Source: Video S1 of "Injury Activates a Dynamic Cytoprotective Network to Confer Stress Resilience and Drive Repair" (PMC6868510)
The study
The authors wound the epithelium of living Drosophila embryos with a laser, and use time-lapse imaging and genetic manipulation to study how the tissue copes with the stress that accompanies wounding and inflammation.

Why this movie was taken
It is part of the basic description of the embryo wound model, with no gene knockdown or drug treatment mentioned. The label reads "ubi-GMA, srp>moe-mch". Magenta is a ubiquitously expressed moesin-GFP, a reporter of actin, used here to show the epithelial cells; being ubiquitous, it need not be confined to them. Green is moesin-mCherry driven by srp-Gal4, which marks hemocytes (Drosophila immune cells). The display colours are therefore swapped relative to the fluorophores. Neither marker reports reactive oxygen species. Single panel; one time point every 30 s; the printed clock runs from 1 to 48 min, but its zero point is not stated (presumably wounding). Scale bar 10 µm.

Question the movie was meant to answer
What do the epithelium at the wound and the hemocytes each do over time after a laser wound?

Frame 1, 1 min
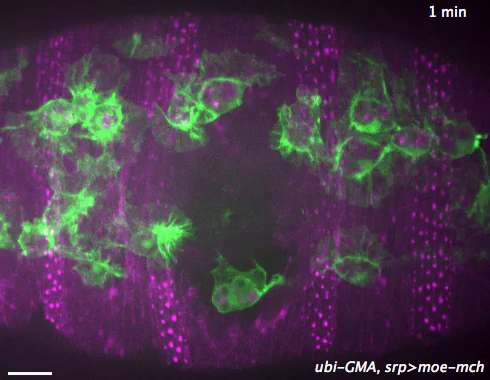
This is the surface of a late-stage Drosophila embryo: a single-layered epithelium over a hemolymph-filled space where hemocytes crawl. GMA shows segmental belts of actin-rich puncta, most likely the bundles that build denticles, which would make this the ventral side. Moesin-mCherry outlines the hemocytes, the fly's macrophages, which normally patrol beneath the epithelium and clear dying cells. In embryos generally, surviving epithelial cells close a hole with a contractile actomyosin cable and protrusions, while damage signals such as hydrogen peroxide draw in hemocytes. The movie tests how these two responses unfold together.

At this moment the epithelium has probably just been ablated: GMA is lost from a broad central area, and the flanking denticle belts are interrupted near it. No continuous actin cable outlines the margin yet, so repair has not visibly organised, and the true edge is hard to place. Hemocytes surround the area but almost none occupy it. They are already spread, with thin lamellae and actin bundles; one beside the damage holds a dense, spiky actin array on its wound-facing side. That could be early polarisation or ordinary patrolling, which one frame cannot separate. Rounded inclusions in several hemocytes, some GMA-positive, may be phagosomes holding earlier corpses.

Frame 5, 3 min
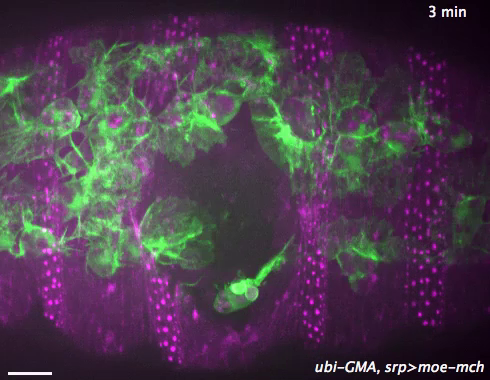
The hemocytes have begun a directed response, while the epithelium is only starting to organise its edge. The hemocyte with the spiky actin array has opened it into a broad, fan-shaped lamella ribbed with actin bundles and reaching into the damaged area, which favours polarisation over ordinary patrolling. Hemocytes at two other points on the margin also extend lamellae inward, and more cells now crowd around one side. Some may have crawled up from deeper tissue. The driver is probably a damage signal acting through branched-actin assembly, but neither marker shows it.

One hemocyte inside the damaged area behaves differently: it withdraws most protrusions, rounds up around bright inclusions and keeps one long arm. It may be injured or lack a surface to spread on.

GMA strengthens along the flanks, and streaks on opposite sides shift a few micrometres toward each other, too convergent for simple drift. This suggests early epithelial contraction, though no continuous cable is visible.

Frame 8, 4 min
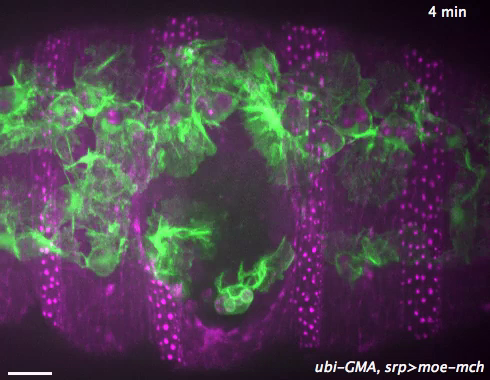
The hemocytes are remodelling their actin more than they are advancing: only modest lamellar gains appear at the margin, where one front moves inward by a few micrometres at most. The fan-shaped hemocyte at the wound's flank gathers its actin into thick bundles as its smooth lamella thins and becomes ragged, while another part spreads along the margin. It is probably exchanging one protrusion for another while testing for adhesive footing.

The inclusion-filled hemocyte is alive and motile, so injury now looks less likely. Its narrow arm widens into a ruffled lamella against the opposite epithelial edge, and its body resolves into several round vacuoles, probably phagosomes. Whether they hold wound debris or older corpses is unclear.

The epithelium begins to define its edge: GMA strengthens in arcs parallel to the margin near that hemocyte, with a bright focus on one flank. This is probably early actomyosin assembly, still patchy rather than a closed cable, and the gap has barely narrowed.

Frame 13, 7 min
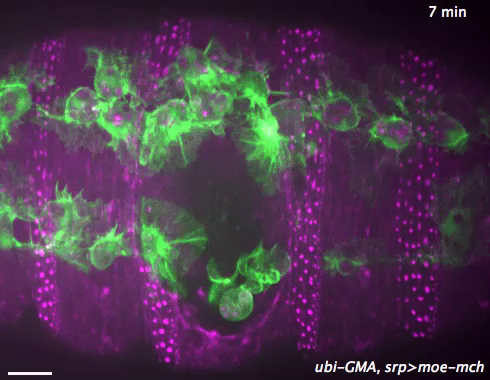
The hemocytes split into two behaviours: those away from the wound pull in their lamellae, while two at its margin keep or enlarge theirs. Over about three minutes, the spread network beside the wound breaks up. Bridging cells withdraw, exposing epithelium between two rows of more compact hemocytes, and cells on the opposite side also round up. They may be detaching and contracting before moving, though none has yet clearly travelled to the wound.

At the margin, one hemocyte expands a smooth, fan-shaped lamella into the gap, braced by an actin bundle. Across from it, another gathers actin into a dense focus with radiating spikes. A neighbouring front has retreated, so recruitment is not a uniform advance.

The inclusion-filled hemocyte rounds its whole cell body into a smooth sphere about 7–8 µm across that still encloses separate inclusions, so this looks like loss of spreading rather than merging of phagosomes. Small rings line the ruffled arm beside it.

Along the nearby margin, epithelial GMA sharpens into a thin arc, consistent with a cable segment forming. The gap barely narrows, so closure has yet to take hold.

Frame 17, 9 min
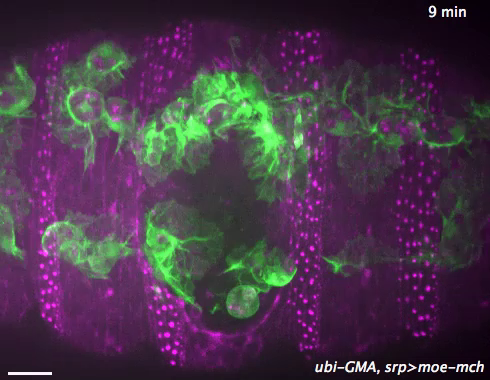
The hemocytes at the margin now act as a packed front. Along one side of the wound, separate cells draw together into a dense, actin-rich arc with lamellae pointing into the gap, and a rounded neighbour flattens into its flank. The large fan-shaped hemocyte pushes its leading edge a few micrometres inward and stretches a tail along the margin. Its corner nearest the arc briefly meets a neighbour's protrusion and then withdraws. Contact repulsion, known between embryonic hemocytes, could explain this, but so could ordinary lamellar turnover.

Several hemocytes farther away spread thin lamellae again, so their earlier rounding was probably a passing phase of protrusion cycling rather than preparation to migrate.

The large sphere stays rounded while the ruffled arm gathers into an actin-rich crescent against the epithelium. They may be two cells, contrary to my single-hemocyte reading.

Epithelial GMA forms a smoother, more continuous arc there, supporting cable assembly, but the gap is barely smaller.

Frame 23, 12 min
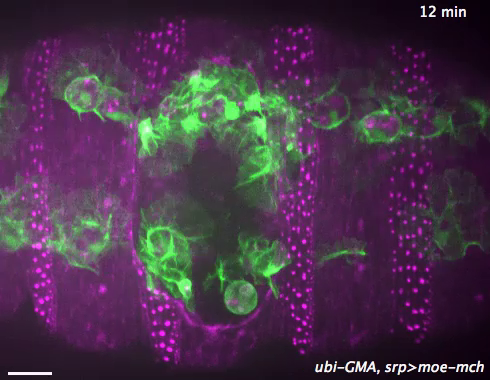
The epithelium is joining up its cable: beside the fan-shaped hemocyte a GMA line already ran along the wound's flank, and the stretch between it and the earlier arc, where GMA was patchy, now fills in, so the two form a nearly continuous line. The opposite flank shows only thin strands. This probably reflects actomyosin linking cell to cell along the edge. The flanks draw about 1 µm closer, to roughly 34 µm apart, so closure is under way but slow while the cable assembles.

Hemocytes hold their positions and reorganise. In the packed front, actin condenses into several dense knots with thin lamellae persisting ahead, and GMA-positive inclusions, possibly phagosomes, show between them. One limb of the front creeps a few micrometres along the margin. The fan-shaped hemocyte draws its actin into a ring around its body; a long bundle reaching into the gap persists for a minute or two, then largely disappears.

Near the arc, the actin crescent opens into a spiky lamella while the sphere stays smooth and round, strengthening the two-cell reading. Farther away, several hemocytes again become compact, consistent with continued protrusion cycling.

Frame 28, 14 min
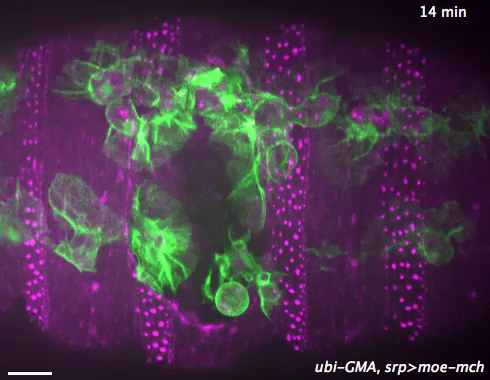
The hemocytes in the packed front are loosening into separate, spreading cells while remaining at the wound. The actin knots at the front's wound-facing edge open into fans and braided bundles, and rounded, inclusion-filled cells become distinct just behind it. More cells also crowd its outer side; they may be recruits from deeper tissue or existing neighbours unfolding. One hemocyte lays a long actin bundle along the flank, extending that limb several micrometres beside the epithelial edge. The margin may be giving it traction.

The fan-shaped hemocyte pulls back the faintest part of its lamella, then its actin ring is replaced by thick radial bundles. This suggests a switch from encircling its body to bracing a spread one. Near the sphere, actin-rich arms lengthen and small rings form, possibly phagocytic cups or macropinosomes; whether the sphere is being engulfed is unclear.

The epithelial GMA line persists on one flank, but the nearby arc becomes patchier. The cable is either remodelling or leaving focus, and closure remains slight.

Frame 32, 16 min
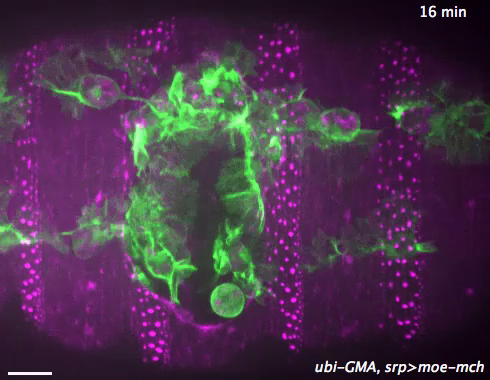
Hemocytes are now both arriving at the wound and spreading across its floor. One inclusion-filled cell leaves its outer neighbour, becomes compact and travels about 6 µm toward the wound in two minutes, trailing an actin-rich tail. This is the clearest directed migration so far, and its detachment probably reflects rear contraction. Another distant hemocyte instead stays outside, tethered to the front by a thin process, so recruitment remains selective.

Along one flank, the packed front and the fan-shaped hemocyte extend lamellae toward each other until they meet, filling the bare stretch between them. The fan-shaped cell's radial bundles give way to a finer mesh and curved bundles. Opposite, a broad lamella persists, supported by fine cross-ribs. The uncovered strip narrows because hemocytes spread; the epithelial margins barely move.

The sphere stays round and not visibly engulfed. Beyond it, the epithelial GMA arc is smooth again, favouring remodelling or focus over cable loss.

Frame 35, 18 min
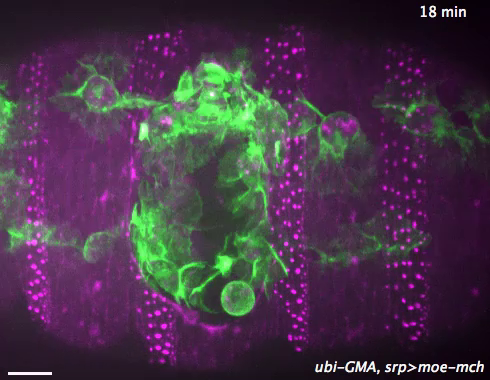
The hemocytes are now reaching across the wound at the end near the sphere, while the epithelium around them holds still. One actin mass rounds into a dense knot and a thin actin process forms between it and the opposite hemocyte group. This looks like a bridge, though contact between the cells cannot be confirmed.

Coverage elsewhere is changeable. The broad, cross-ribbed lamella breaks into ragged spokes as a cell body holding GMA-positive inclusions appears beside it, which may be crowding or displacing it. The packed front becomes dense again, with several overlapping actin rings.

Arrival slows: the recently migrating hemocyte gains only about 2 µm once embryo drift is allowed for, then re-spreads with a fan facing away from the wound. Another outside cell withdraws its processes and rounds up, losing its reach to the margin; a third keeps its tether, now thicker.

Epithelial GMA is more distinct along one flank, suggesting continued cable assembly, but the opening keeps its width.

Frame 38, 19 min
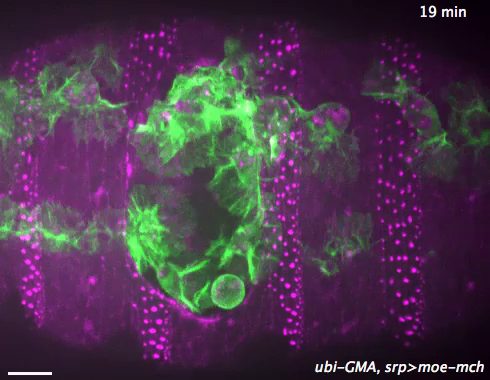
The hemocytes keep trading coverage rather than adding to it. The packed front and the fan-shaped hemocyte, which had met along one flank, part again and re-expose a strip between them. As they separate, the fan-shaped cell gathers its curved bundles into a star-shaped actin mass with short radiating spikes. This fits contact repulsion better than steady filling, though spontaneous retraction remains possible. Opposite, the ragged hemocyte rebuilds a smooth, ribbed lamella within about 30 s, then its edge begins to break into spokes again, so crowding did not lastingly displace it.

Near the sphere, the thin bridge is lost and the actin knot unfolds into branches that join the hemocytes on one flank. Whatever contact there was did not hold.

Outside, the rounded cell flattens and its lamella reaches the margin again, so its loss of reach was temporary. Another pulls in its far end by roughly 10 µm without clearly advancing.

The epithelial opening keeps its width once drift is allowed for.

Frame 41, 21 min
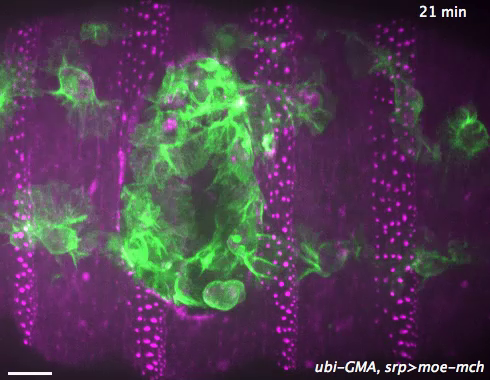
The hemocytes at the wound are spreading again and covering more of its floor. In the packed front, thick actin masses give way to separate bundles and broad, thin lamellae. These meet the fan-shaped cell's group and refill most of the strip exposed a few minutes ago, so that retreat was not lasting. Lamellae from both flanks now leave only a narrow uncovered slit. The epithelial edges keep their spacing, although the GMA line along one flank thickens, probably as its cable strengthens.

A GMA-rich inclusion becomes prominent inside a front hemocyte, consistent with a phagosome. A slight embryo roll or focus change could contribute, and could also explain cells newly visible at the periphery.

Away from the wound, several hemocytes separate from neighbours and compact, while the formerly tethered cell re-spreads a fan outside the margin as its link thins.

The long-round sphere becomes two-lobed within about a minute. Blebbing of a living cell's cortex could explain this, but so could pushing by neighbours or partial engulfment.

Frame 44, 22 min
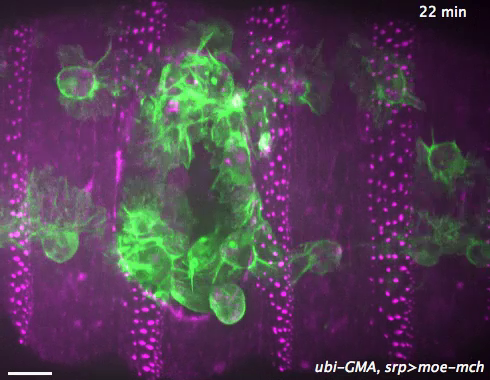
The hemocytes lose part of the wound floor they had just covered, while the epithelium holds its edge. Soon after meeting, the packed front and the fan-shaped cell's group part again, and the front's broad lamella pulls back, partly collapsing into spikes. One long actin spike persists beside the slit, which widens slightly. This second separation after contact strengthens the case for contact repulsion, though it is not lasting avoidance: the fan-shaped cell soon sends a thin lamella back along the margin.

Nearer the sphere, branched actin gathers into a compact, rounded cell body with a short spike.

One distant hemocyte travels roughly 6–7 µm broadly toward the wound, led by a protrusion on its wound-facing side. Recruitment may therefore extend well beyond the margin, but one path cannot exclude patrolling. Others round their cell bodies while keeping thin lamellae.

The two-lobed sphere reorients and becomes more compact, with internal dividing lines. Cortical remodelling or a passive roll could explain this; engulfment remains unproven.

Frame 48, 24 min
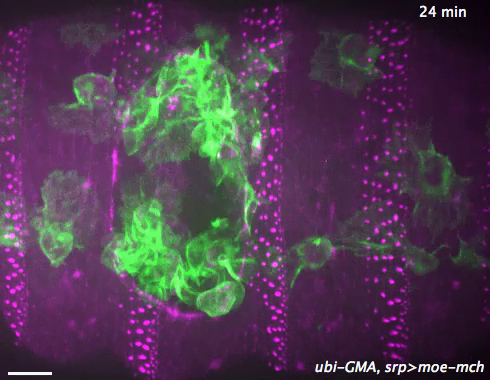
The hemocytes give up wound floor on the flank nearest the new opening while their actin reorganises around its ends. One flank cell's lamella draws back over about a minute, leaving first a thick diagonal bundle and then a slender strand along the epithelial edge, so the uncovered slit broadens into an oval. Actomyosin contraction or weakened adhesion could drive this collapse; no fresh collision clearly precedes it, so contact repulsion cannot explain every retreat.

The packed front builds a long transverse bundle with a smooth lamella ahead of it, then condenses at one end. Bundles also thicken in the opposite group, and a small actin knot remains at the opening's edge.

Recruitment remains mixed: one outside hemocyte nears the margin by about 5 µm, another travels obliquely by roughly 9 µm, and a third compacts while a long process links it to distant neighbours.

The sphere briefly becomes two-lobed again, then flattens against adjacent hemocytes, still without clear engulfment. The epithelial margins barely move, so the larger opening reflects hemocyte retreat.

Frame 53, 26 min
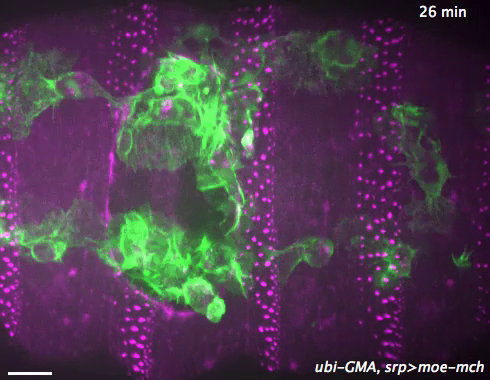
The hemocytes are pulling back at one end of the wound and rebuilding at the other, so the uncovered floor shifts rather than fills. The fan-shaped cell's group first fans out fine spikes behind a faint lamella, then withdraws it by several micrometres and curls its actin into dense arcs. No collision precedes this, again favouring contraction or lost adhesion over contact repulsion. Opposite, the packed front keeps its broad lamella as the leading edge becomes serrated and ribbed, while its rear rounds into ring-like actin. The flank cell that had collapsed sends out a small, bundle-edged lamella and then a thin fan, so its retreat was partly reversible.

Outside, two hemocytes on one side spread fans away from the wound while keeping thin processes toward it; another cell opposite drifts outward by about 3 µm. Adhesion or competing cues may hold them back.

The sphere constricts into a larger and a smaller lobe, consistent with blebbing or fragmentation. The epithelial margins converge by at most about 1 µm.

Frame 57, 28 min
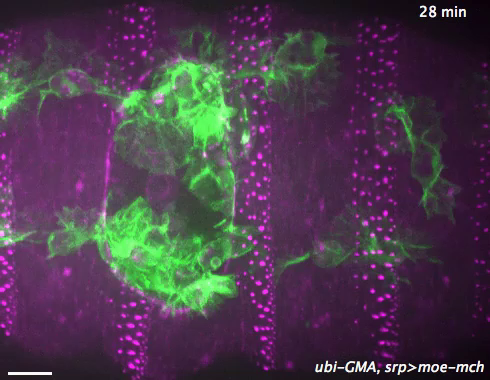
The long-rounded hemocyte abandons its spherical state and spreads. Its smaller lobe merges back into the body within about a minute, then the cell flattens and sends out an actin-ribbed fan along the wound's far corner. This makes my fragmentation and engulfment readings unlikely: it behaves like a living, blebbing cell regaining adhesion, perhaps on the nearby margin. A small actin ring beside it could be a macropinosome or phagocytic cup.

The fan-shaped cell's group first erects spikes, then fills them in with lamella, regaining a few micrometres of floor. The flank cell braces itself with an angled bundle, but the slit beside it stays open.

Outside, one hemocyte advances steadily about 6 µm toward the wound while another shifts outward, so recruitment remains selective.

The epithelial outline is now more nearly continuous, with GMA running along both flanks and around the corner between them. This probably reflects a cable linking up, though hemocyte actin overlaps it. The margins keep their spacing once drift is allowed for.

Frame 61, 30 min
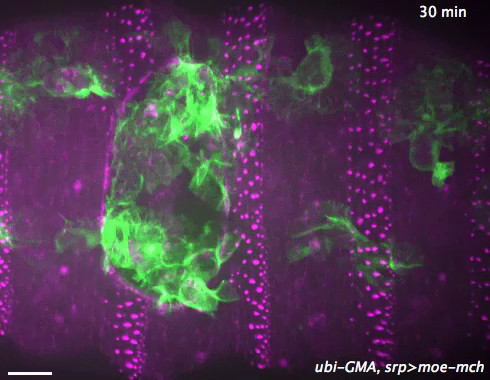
The hemocytes are bridging the wound again, this time along the flank with the strongest cable. The packed front's thin lamella extends several micrometres beside that edge until it meets the opposite group, leaving uncovered floor mainly on the other flank. Meanwhile the front's dense actin knot opens into radiating spikes within about a minute, then splits into separate thick bundles.

The fan-shaped cell's group takes down its tall spikes and concentrates actin around round, vacuole-like spaces at the margin, keeping a faint lamella ahead. It may be anchoring there while holding engulfed material, though the contents are unclear. The flank cell remodels its angled bundle every 30 s without gaining floor, so actin turnover here outpaces movement.

Outside, one hemocyte pulls its actin-rich foot off the margin, exposing a continuous GMA line around that corner. This supports the linked-up cable inferred earlier. A distant, elongated hemocyte spreads broad lamellae at one end and compacts the other. The opening now measurably shrinks: its flanks converge by about 1.5 µm in two minutes and its long axis also shortens slightly, consistent with a ring of cable pulling on all sides.

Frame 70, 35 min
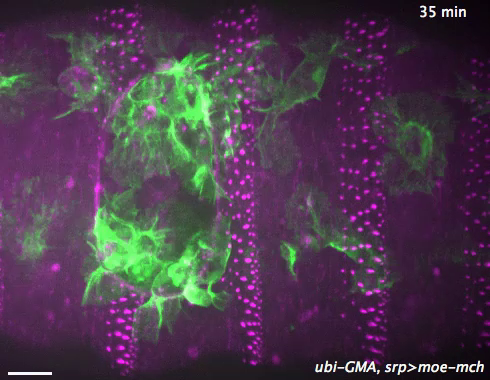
The hemocytes lose their bridge along the strong-cable flank and then partly rebuild it. The packed front and the opposite group part within about a minute of meeting, again consistent with contact repulsion. Both later extend fine lamellae and spikes until only a narrow gap separates them there. The flank cell draws its long bundle back toward the front and gathers it into a knot, exposing a faint GMA line along that edge. This suggests the cable also runs along the weaker flank.

Outward spreading now becomes clear: hemocytes at the fan-shaped group's end send spikes and then broad lamellae past the margin, probably beneath intact epithelium. They may be exploring better footing or starting to leave, but their bodies remain at the wound.

Outside, one hemocyte withdraws from the margin, while a distant cell becomes round with lamella on all sides, suggesting no strong directional cue. The epithelial flanks come only about 0.5 µm closer, but the opening shortens by about 3 µm along its long axis, so closure continues from its ends.

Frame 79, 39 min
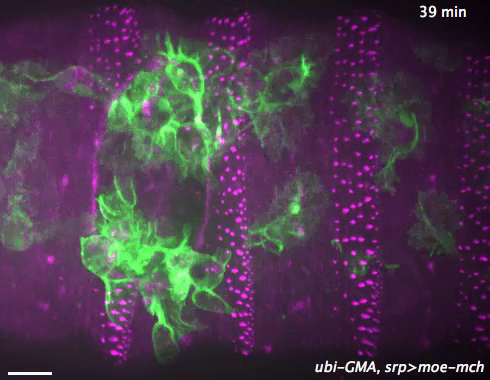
The hemocytes shift part of their mass outward from the wound while the epithelium shows a clearer cable. At the fan-shaped group's end, earlier outward lamellae are followed by rounded, inclusion-bearing cell bodies bulging to both sides. Beyond the margin, one broad fan narrows into a stalk with a rounded tip. This strengthens the idea that some cells are relocating beneath intact epithelium, though they stay joined to the group, so departure is unproven.

On the floor, that group first erects a burst of actin spikes and touches the packed front along the strong-cable flank; the two then part again. The flank cell keeps remodelling its forked bundle until it withdraws in the last minute. On that flank, GMA resolves into a smooth line, supporting a cable on the formerly weaker side. The opening narrows by 1–1.5 µm and shortens by about 2 µm, losing roughly a tenth of its area in just over four minutes, as a contracting ring would produce.

Outside, one hemocyte spreads all round, then polarises with arms toward the wound; the distant round cell becomes lopsided, so its lack of direction was temporary.

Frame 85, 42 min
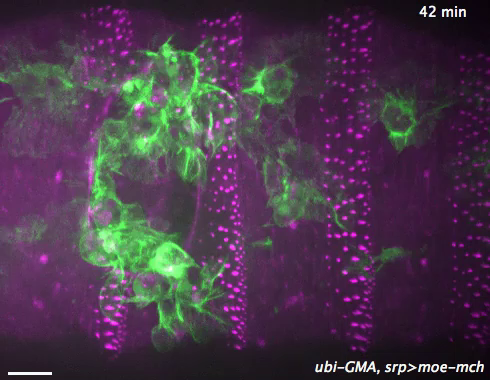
The hemocytes reoccupy the strong-cable flank, and this time they largely hold it. The fan-shaped group first sends long spikes beside the epithelial edge, then lamella fills between them, and within about a minute a rounded, inclusion-bearing cell body follows. Lamellae from the packed front come down to meet it, and the strip thins but does not fully reopen for over a minute. Contact repulsion is therefore not inevitable; the edge may offer adhesion that outweighs it.

Next to this, one hemocyte condenses into a dense, actin-rich body as its thin-walled round neighbour collapses in outline. Engulfment is unlikely, because the neighbour's inclusions stay together outside the dense cell and shift several micrometres away from the wound, behind new spiky arms. It is probably crawling outward, so exploration beyond the margin continues.

Outside, one hemocyte withdraws its wound-facing feet and extends an arm away, briefly holding a round actin bead; others become compact.

The GMA lines persist on both flanks and draw about 1 µm closer, so closure continues slowly.

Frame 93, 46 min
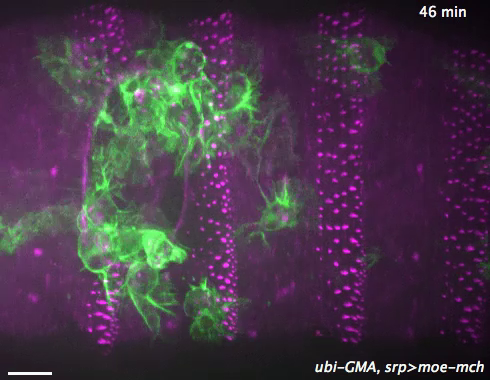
The hemocytes are trading members with the surrounding tissue: some leave as others reach in. Beyond the fan-shaped group, the inclusion-bearing neighbour of the dense cell, now with spiky arms, pulls free over about a minute, then rounds up and respreads short spikes some 10 µm from its former neighbours, so the departure I called unproven now looks real. On the opposite side, a hemocyte beneath intact epithelium extends a broad arm more than 10 µm until it reaches the wound edge, and another flattens and then abuts the packed front. Wound cues probably still act locally, because the distant round cell instead crawls roughly 15 µm, mostly along its segment rather than toward the wound.

Along the strong-cable flank, the hemocytes withdraw their thick actin but keep a thin lamella there, then send spikes back, so coverage persists in weaker form.

The GMA lines remain smooth on both flanks and converge steadily by about 1.5 µm, while the opening also shortens by about 2 µm. Slow cable contraction best explains this: a roll is unlikely, because the next pair of denticle belts keeps its spacing.

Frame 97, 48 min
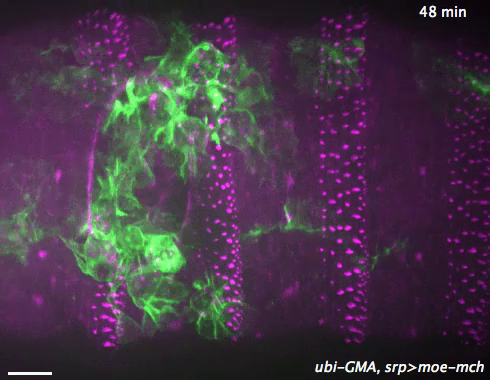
The hemocytes keep swapping footholds to the end, while the epithelial opening, though much smaller, outlasts the recording. The cell whose broad arm had reached the wound edge withdraws it within about a minute and stays outside, so that contact was only exploratory. Between the wound and the next denticle belt, an isolated hemocyte loses its long link to its neighbours, flattens and stretches into a slender, two-ended strand along the embryo's long axis. It is probably probing both ways, though sinking out of focus could thin it too. Another isolated cell turns its short spikes into a star of long ones.

Along the strong-cable flank, a small actin cup condenses into a bright knot, then gives way to spikes, thickening the weak coverage there. This could be a macropinocytic or phagocytic cup. The dense, inclusion-bearing cell reabsorbs its side lobe.

GMA lines remain on both flanks and come less than 1 µm closer in these two minutes. Such small steps have added up: the opening is now about 23 µm wide and 43 µm long, roughly half the area it had at 7 min, so the cable-lined edge has been closing the wound slowly all along.

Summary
A wounded fly embryo combines two responses: epithelial cells build a contractile actin edge, and hemocytes crawl in on branched and bundled actin. At 1 min GMA marks a broad gap, with few hemocytes inside. From 3 min hemocytes at the margin polarise, and by 12 min they form a dense actin-rich front at one end of the wound with separate groups elsewhere along it. GMA is then a clear line along part of the edge, probably an actomyosin cable, and by about 28–30 min it runs along both flanks and around most of the wound. Hemocytes cover most of the floor by 21 min, then repeatedly retract and refill; some arrive while others leave.

Closure is slow but steady. The flanks move together at about 0.3–0.4 µm per minute throughout: about 36 µm apart at 7 min, 34 at 12, 31 at 21, 28 at 30 and 23 at 48 min. The long axis stays near 60 µm until about 24 min, then shortens to 43 µm. Area therefore halves between 7 and 48 min. The belts flanking the wound also draw together, by about 9 µm, while the next pair does not, so drift or roll is an unlikely cause.

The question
Largely answered at the level of what each tissue does. The epithelium assembles a GMA-rich edge (7–12 min on one side, nearly all round by 30 min) and draws in its flanks from the start and its ends after about 24 min, without closing the hole. An open wound at 48 min is not abnormal here: in another movie of this study a control wound is still open at 80 min and almost closed by 110 min. Hemocytes respond sooner: few occupy the wound at 1 min, they gather at its margin by 12 min, and they still crowd it at 48 min while turning over their protrusions. Some carry inclusions consistent with phagosomes. The movie does not show what attracts them, whether they engulf wound debris, or whether they help closure. Individual epithelial cell borders and myosin are not visible, there is no unwounded comparison, and recording stops before closure.

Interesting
1. Hemocyte groups repeatedly meet and part (16–19, 21–22 and 30–35 min), but stay together longer around 42 min. Contact repulsion, which in dispersing hemocytes involves coupling of the two actin networks, rising tension and then retraction (PMC4398973), may compete with adhesion to the wound edge. I am moderately sure of the cycle, less of the cause, since some retreats follow no collision. Tracking labelled single cells, and ablating one partner before contact, would test this.

2. One hemocyte's body rounds into a smooth sphere by about 7 min, becomes two-lobed from about 20 min, then spreads by 28 min. It may lack a substrate until hemocytes or the margin provide one. I am fairly sure of both the rounding and the spreading, since the cell can be followed every 30 s, but not of the cause. Three-dimensional imaging and a matrix marker would help.

3. GMA puncta change shape even in a denticle belt well away from the wound: they are slightly longer across the embryo early on, about round by 24 min, and roughly a third longer along the head–tail axis by 48 min. This fits normal maturation, since predenticles start as unpolarised blobs and then become polarised backwards (PMC4890672). Tissue strain is a weaker explanation, because the spacing to the next belt grows by only about a tenth. I have moderate confidence, because focus also changes. Stage-matched unwounded embryos, and comparing puncta shape with distance from the wound, would separate them.

